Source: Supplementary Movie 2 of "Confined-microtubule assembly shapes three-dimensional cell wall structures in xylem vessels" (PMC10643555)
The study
The authors work on Arabidopsis metaxylem vessel cells, which lay down a thick secondary cell wall interrupted by pits (areas left unthickened), with arches of wall growing over the pit membranes. They ask what the microtubule-associated proteins MAP70-1 and MAP70-5 do in this process, using CRISPR/Cas9 mutants, live imaging and assays with purified proteins.

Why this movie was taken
To follow microtubule growth in living cells lacking both proteins. It shows a metaxylem vessel cell of a map70-1 map70-5 double mutant expressing GFP-EB1b from the XCP1 promoter; Supplementary Movie 1 is the wild-type counterpart. EB1b binds the growing plus ends of microtubules, where it appears as comet-like streaks. There is one greyscale panel, bright being GFP signal, with no labels identifying pits. Xylem cells were imaged in 7-day-old seedlings, apparently on a spinning-disk confocal; the organ is not stated for this movie (probably root). Images were taken every 2 s (53 frames, about 104 s) and play at 5 frames per second. Scale bar 5 µm.

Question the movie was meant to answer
Where in the mutant cell does the EB1b signal appear, and how does it move over time?

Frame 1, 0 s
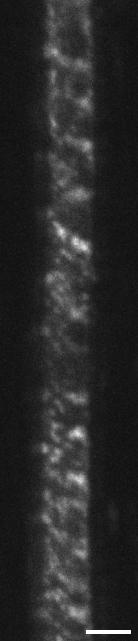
This metaxylem vessel cell is building a patterned secondary wall, and GFP-EB1b reports where its cortical microtubules are growing. Cortical microtubules guide cellulose synthase complexes, so their distribution helps decide where wall thickens. In other work on metaxylem, locally active ROP11 recruits MIDD1 and Kinesin-13A, which disassemble microtubules and keep future pits thin (PMC6070580), while microtubules persist around the pit borders. EB1b recognises the freshly polymerised GTP-like lattice at plus ends and falls off as that lattice matures, so each comet marks growth, not the whole polymer. With MAP70-1 and MAP70-5 absent, the movie asks whether growing ends still respect the boundaries between thickening wall and pits, or stray into the pits.

At this moment polymerisation is already unevenly distributed. Plus ends are concentrated in short, transverse to oblique streaks and clusters along the cell, separated by rounded, EB1b-poor patches, most clearly toward one end of the imaged stretch; the cell runs out of view at both ends. Those patches are probably pits, but nothing here marks them. The brightest streaks, which I will call the mid-cell cluster, probably combine several plus ends too close to resolve. A dim stretch further along may have few growing ends or lie slightly out of focus. Growth direction, speed and entry into pits cannot be judged from one frame.

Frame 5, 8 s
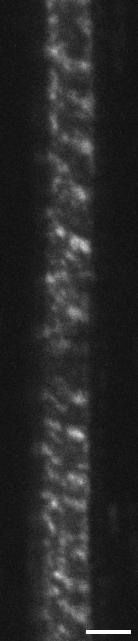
Plus ends keep growing while the places that host growth stay largely the same. The brightest oblique cluster near mid-cell and most of the transverse bands persist through all 8 s. That does not yet require replacement: an end growing at a few µm/min would shift by only about its own comet length in this time.

Within these sites individual signals do change. In the crowded half beyond the dim stretch, a compact spot at one flank extends obliquely inward, its leading edge advancing roughly 0.5–0.7 µm. That would be about 4–5 µm/min, against 8–9 µm/min for comets in the single wild-type counterpart movie at the same stated frame interval. Polymerisation may therefore be slower without MAP70-1 and MAP70-5, but this is one uncertain track and one cell of each genotype. Nearby, a paired cluster dims while another focus brightens, fitting loss and gain of growing ends.

The clearest rounded EB1-poor patches remain mostly dark. Faint signal appears between clusters at the opposite flank, but without a pit marker it cannot be called entry into a pit.

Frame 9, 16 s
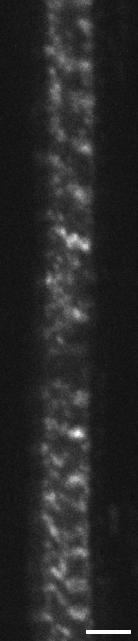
Plus ends keep growing along the same oblique and transverse tracks, so the growth sites hold their pattern while their occupants change. In the mid-cell cluster, the gap between the isolated spot and its brighter neighbours gradually fills until they form an almost continuous oblique chain. Several ends probably advance along a shared microtubule bundle.

In the more crowded half of the cell, one oblique streak extends inward and another detaches from the flank and advances roughly 0.8 µm. This again suggests several µm/min and that polymerisation persists without both MAP70 proteins. Nearby, EB1b follows the edge of a small, round, EB1-poor patch, as expected if microtubules curve around a pit border.

Just beyond the mid-cell cluster, a weak signal shifts into dimmer cortex, then broadens and slows. It could be a growing end leaving the main array and losing EB1b, but overlapping faint comets would look similar. The dark patches are not strictly empty: in the wide one beside the mid-cell cluster, a faint comet moves steadily along an oblique path across the interior. If these patches are pits, single microtubules still grow over them, though far more dimly than along the bands.

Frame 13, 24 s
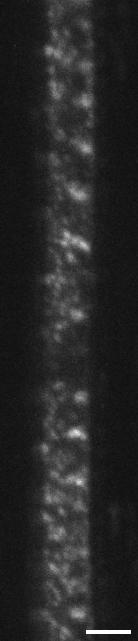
Growth stays anchored at the same sites, and several bright foci have now held their places for 24 s. A single end growing at the earlier estimated 4-5 µm/min would have travelled 1.6-2 µm in that time, so these foci probably reflect successive ends along bundles. EB1b binding the bundle lattice, or ends growing along the focal axis, could look similar.

In the mid-cell cluster, the outer arm remains a continuous oblique streak while the inner part breaks into separate foci. Just beyond it, a weak signal shifts toward the cluster, then brightens in place between 20 and 24 s, suggesting that ends accumulate or come into focus rather than one comet travelling on. At the opposite flank, a compact site dims into fainter spots as growth there declines.

In the crowded half, an oblique streak splits into two foci, and its inner tip barely advances, perhaps stalling. Signal weakens around the small round patch there. In the clearer half most EB1b stays at patch edges, but a faint comet lies inside the outermost dark patch by 20-24 s, and others continue obliquely across the patch beside the mid-cell cluster, so these interiors admit some growing ends.

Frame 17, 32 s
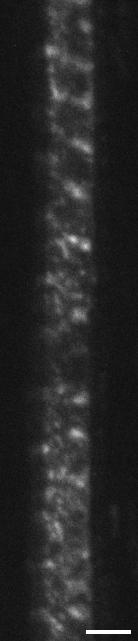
Growing plus ends now trace the borders of EB1b-poor patches more completely, suggesting that without both MAP70 proteins this cell can still organise polymerisation around probable pits. In the half where these patches are clearest, the gap between opposite flanks fills with a faint transverse band by 28-30 s. EB1b also forms a streak along one flank, and the two signals on the patch's far side draw together by 32 s, partly because an end grows inward from that flank along the patch border. The interior stays mostly dark, so these ends probably follow bordering microtubules. Even so, in the neighbouring patches faint comets cross obliquely, so the borders concentrate growth without fully confining it.

In the mid-cell cluster, a side focus becomes a short, steep branch by 28 s, perhaps ends growing along a diverging microtubule, while the outer arm separates into two foci.

In the crowded half, one transverse chain joins up by 28 s, then breaks into foci by 32 s as its flank-side signal weakens. Such gain and loss over a few seconds fits turnover of growing ends on a more persistent bundle.

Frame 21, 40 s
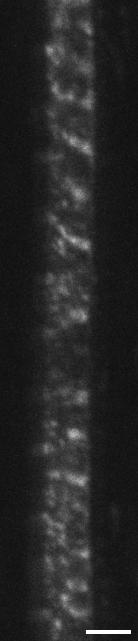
Plus ends now line up along whole stretches of microtubule track. In the mid-cell cluster, an oblique line joins the paired foci to a faint site on the opposite flank, emerging at 34 s and becoming nearly continuous by 36-38 s. The newly bright stretch is about 3 µm, whereas one end at the earlier estimated speed would cover roughly 0.3 µm in 4 s. Several ends probably populate an existing bundle, although the bundle tilting into focus could look similar.

In the crowded half, EB1b extends from a compact flank-side streak into a curved border around a small EB1-poor patch, most clearly by 38-40 s. Without both MAP70 proteins, ends can apparently still follow curved paths around probable pits. A transverse chain nearby consolidates into two segments, while the steep streak beyond it breaks into foci.

Border growth is not constant: the faint transverse band near the far end of the clearer half fades by 40 s. The patches beside it stay mostly dark, but in the wide patch next to the mid-cell cluster a faint end keeps advancing obliquely inward at about 4-5 µm/min, growth across a probable pit rather than around it.

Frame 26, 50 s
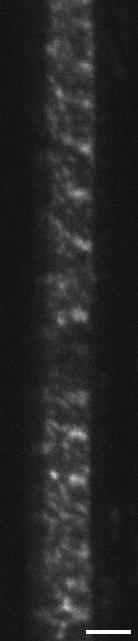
Growing ends are being redistributed along tracks that mostly stay put. In the crowded half, a compact flank-side focus lengthens into an oblique streak by 46 s and nearly meets signal from the opposite flank. In the neighbouring transverse chain, the inner segment condenses into a bright spot that barely moves between 44 and 50 s. Ends probably pile up or overlap there, though growth along the focal axis could look similar.

Other tracks lose growing ends. In the mid-cell cluster, the inner line fades by 48-50 s while its flank-side arm persists, so that full alignment lasted only about 10 s. The curved border seen at 40 s opens as its flank-side limb dims, leaving a brighter inner limb. Ends can follow a curved path in this mutant, but here that growth is brief; EB1b loss does not show that the microtubules themselves have gone.

By 50 s, faint oblique streaks replace scattered foci beside the transverse chain. Without a pit marker, they could lie over wall or pits.

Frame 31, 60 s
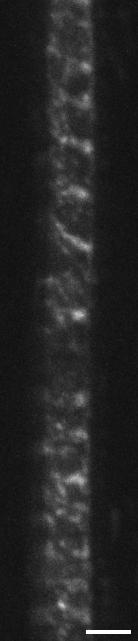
Growing ends are concentrating on a few tracks, and the contrast between those tracks and the EB1b-poor patches has sharpened in the half with the clearest patches. The long oblique track there fills inward until EB1b is nearly continuous across the cell by 58-60 s, probably several ends on one bundle. Beyond it, transverse signal and paired flank foci outline two rounded patches whose interiors stay mostly dark. Without both MAP70 proteins, growth can still respect probable pit borders here. In the wider dark patch beside the long track, however, a faint end grows on obliquely through the interior, about 0.8 µm further in these 10 s, and a second follows a parallel path closer to the flank.

The crowded half is less orderly. The stationary inner spot fades after 52 s, while its flank-side partner brightens into an arch that reaches about 0.5 µm inward, so growth is rebalancing along that track. In the neighbouring chain both parts weaken. Between these chains, the limb beside the small patch gives way to a faint transverse signal by 56-60 s; this could be ends crossing a probable pit or following another track. The faint oblique streaks nearby are clearest at 52 s, then break into foci.

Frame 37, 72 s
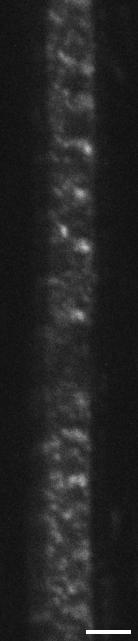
Growing ends are leaving the middle of the long oblique track. EB1b stays almost continuous there through 64 s, then the line opens into two foci by 68-72 s; the inner one brightens and shifts only slightly toward the flank. Ends probably gather at one stretch of the bundle while the gap empties, so without MAP70-1 and MAP70-5, such alignment again lasts seconds.

Other tracks gain ends. Between two EB1b-poor patches in the clearer half, a flank focus extends obliquely inward from about 66 s, roughly 0.7-1 µm by 72 s, while the patches beside it stay mostly dark. In the crowded half, separate foci join into an oblique streak at 64 s, whose inner tail then shifts flankward until a short transverse band remains. Growth runs both ways across the cell, as expected where oblique tracks carry microtubules of opposite polarity.

Nearby, another focus stretches obliquely by 64 s, then condenses and hardly moves after 68 s. Two faint fronts approach this point from opposite sides, so it is probably two ends meeting and overlapping on one track rather than a single stalled end. Between the transverse chains, the limb beside the small patch returns by 64-66 s and fades again, while a separate focus sets off obliquely from the flank into the dark area there.

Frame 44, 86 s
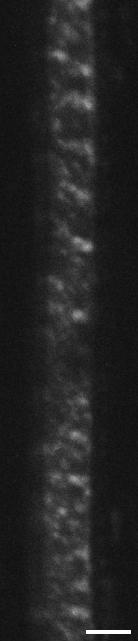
Growing ends redistribute from isolated foci into streaks and curved borders, so without both MAP70 proteins this cell still builds orderly growth around some probable pits. In the clearer half, a broad flank signal resolves into an arch by 82-84 s; with the transverse band beyond it and a faint spot on the far side, EB1b nearly encircles a dark rounded patch. The interior stays almost empty, fitting ends guided by bordering microtubules, though the outline is uneven and appears only for seconds. The outermost patch does the opposite: faint foci and a diffuse oblique streak spread through its once dark interior.

On the long oblique track, the inner focus fades steadily from 74 s. Its flank-side partner brightens, then spreads inward into a two-lobed streak by 84-86 s, so ends probably repopulate the emptied stretch. The neighbouring focus likewise dims while lengthening obliquely.

In the clearer half, an oblique streak moves about 0.7 µm toward the flank in roughly 10 s, about 4 µm/min, consistent with the earlier rates. In the crowded half ends keep travelling too. The condensed focus splits at 80-82 s into two that separate in opposite directions, so two ends had probably passed each other on antiparallel microtubules. Another end grows obliquely across the dark area between the transverse chains.

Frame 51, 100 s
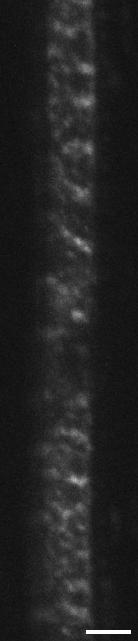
Growing ends now occupy places that had been dark as well as tracks that had held compact foci, so polymerisation is still being re-sited without either MAP70 protein. The clearest change is in the outermost patch: a bright focus forms in its interior by 92-98 s and draws out into a band toward one flank by 100 s. EB1b there is about twice its level in the first seconds, after allowing for bleaching, so a new track probably divides what had looked like a pit. A bundle moving into focus could look similar. The patch nearly encircled at 84 s loses part of its arch, and faint foci appear inside from about 92 s; growing ends may enter, though out-of-focus signal could contribute.

On the long oblique track, the two-lobed streak narrows and extends inward, from roughly 2 to nearly 4 µm by 100 s. One end could cover about 1 µm in that time, so several probably line up on one bundle. In the crowded half, a focus lengthens into an arch by 96 s. Nearby, an isolated spot fades by 92 s, then EB1b reappears about 0.5 µm away as a V-shaped junction, perhaps ends converging along the border of the dark patch beside it. One mid-cell focus barely moves throughout.

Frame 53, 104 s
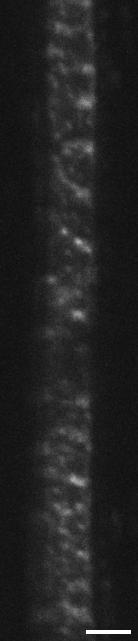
Growing ends are still being reshuffled along curved and oblique tracks as the record ends. In the clearer half, a faint limb sharpens by 102-104 s into a curved line several µm long, running from a flank focus toward the opposite side; with the arch beyond it, EB1b borders much of a mostly dark patch. One end would cover only about 0.3 µm in 4 s, so several ends probably populate a bordering bundle, or the bundle comes into better focus. The new band through the formerly dark outermost patch is still there.

The long oblique track again loses its continuity, breaking into an inner focus and a flank-side streak. In the crowded half, the V-shaped junction opens into separate foci, so any convergence there was brief.

Over the whole record, this double mutant keeps polymerising microtubules, often around probable pits, but individual borders are transient and ends also cross the dark patches. Trackable ends grow at about 3.5-4.5 µm/min, in both directions along oblique tracks; in the single wild-type counterpart, comets run along similar oblique paths at 8-9 µm/min. Slower growth may therefore accompany MAP70 loss, but one cell of each genotype cannot separate that from cell stage or imaging conditions.

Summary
This metaxylem vessel cell grows cortical microtubules in a patterned array, which in other work guides cellulose deposition into thick wall around thin pits. GFP-EB1b shows only growing plus ends. From 0 s they cluster on oblique and transverse tracks, leaving rounded EB1b-poor patches that are probably pits.

Over 104 s the pattern mostly held while its occupants changed. Many single ends can be followed: they move at about 3.5-4.5 µm/min, obliquely and about equally in both directions, some for several µm. Polymerisation therefore continues without MAP70-1 and MAP70-5, but at about half the 8-9 µm/min of the one wild-type counterpart. The long mid-cell track filled at 36-38 s, thinned by 48-50 s, refilled at 58-64 s, split into foci by 72 s, extended again by 100 s and broke up by 104 s. Several ends probably share persistent bundles, although movement through focus could contribute.

Curved growth bordered probable pits at 38-40, 82-84 and 102-104 s, each outline brief. Faint ends also crossed dark patches throughout, and the outermost patch was divided by a new band of EB1b by 100-104 s.

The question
In this mutant cell, EB1b is brightest in flank foci, on oblique to transverse tracks and along curved borders of EB1b-poor patches (0, 72, 104 s). Flank foci stay in place while comets travel obliquely in both directions, sometimes meeting and passing (68-82 s). Patches are dim but not closed to growth: ends cross the one beside the mid-cell track in succession, one advancing about 5 µm between roughly 20 and 84 s, and foci appear in another from about 92 s.

The movie answers partly. It shows distribution, direction and speed, but pits are unlabelled, comets are crowded, and a thin optical section hides growth along the focal axis. Comets in the wild-type movie follow similar oblique paths but faster, and less of the EB1b pattern stays fixed. With one cell each, possibly at different stages, this cannot be assigned to MAP70 loss; more cells and a pit marker are needed.

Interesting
First, bright foci persist along one flank, roughly 4-6 µm apart where patches are clearest (0, 24, 72, 104 s). A fixed pattern makes up about 60% of the EB1b contrast here and about 30% in the wild-type movie. The foci could mark bundles between neighbouring pits, where ends repeatedly arrive or start. Persistence is clear, the cause uncertain: ends growing along the focal axis at the cell's curved side would also accumulate signal. Z-stacks with tubulin, wall and γ-tubulin markers would test this.

Second, growth is about half as fast as in the wild-type movie. MAP70 proteins might promote elongation directly or by organising bundles, or this cell may be older or cooler. The difference between the two movies is clear, its cause is not; comet speeds from many stage-matched cells, and a rescue line, would decide.

Third, the dim stretch stays poor in growing ends throughout, separating a half with clear patches from a crowded half, although ends grow at similar speeds in both. Wall patterning may be at different stages along the cell, or this may be a junction between two cells. Confidence is low; membrane and wall markers in three dimensions would decide.

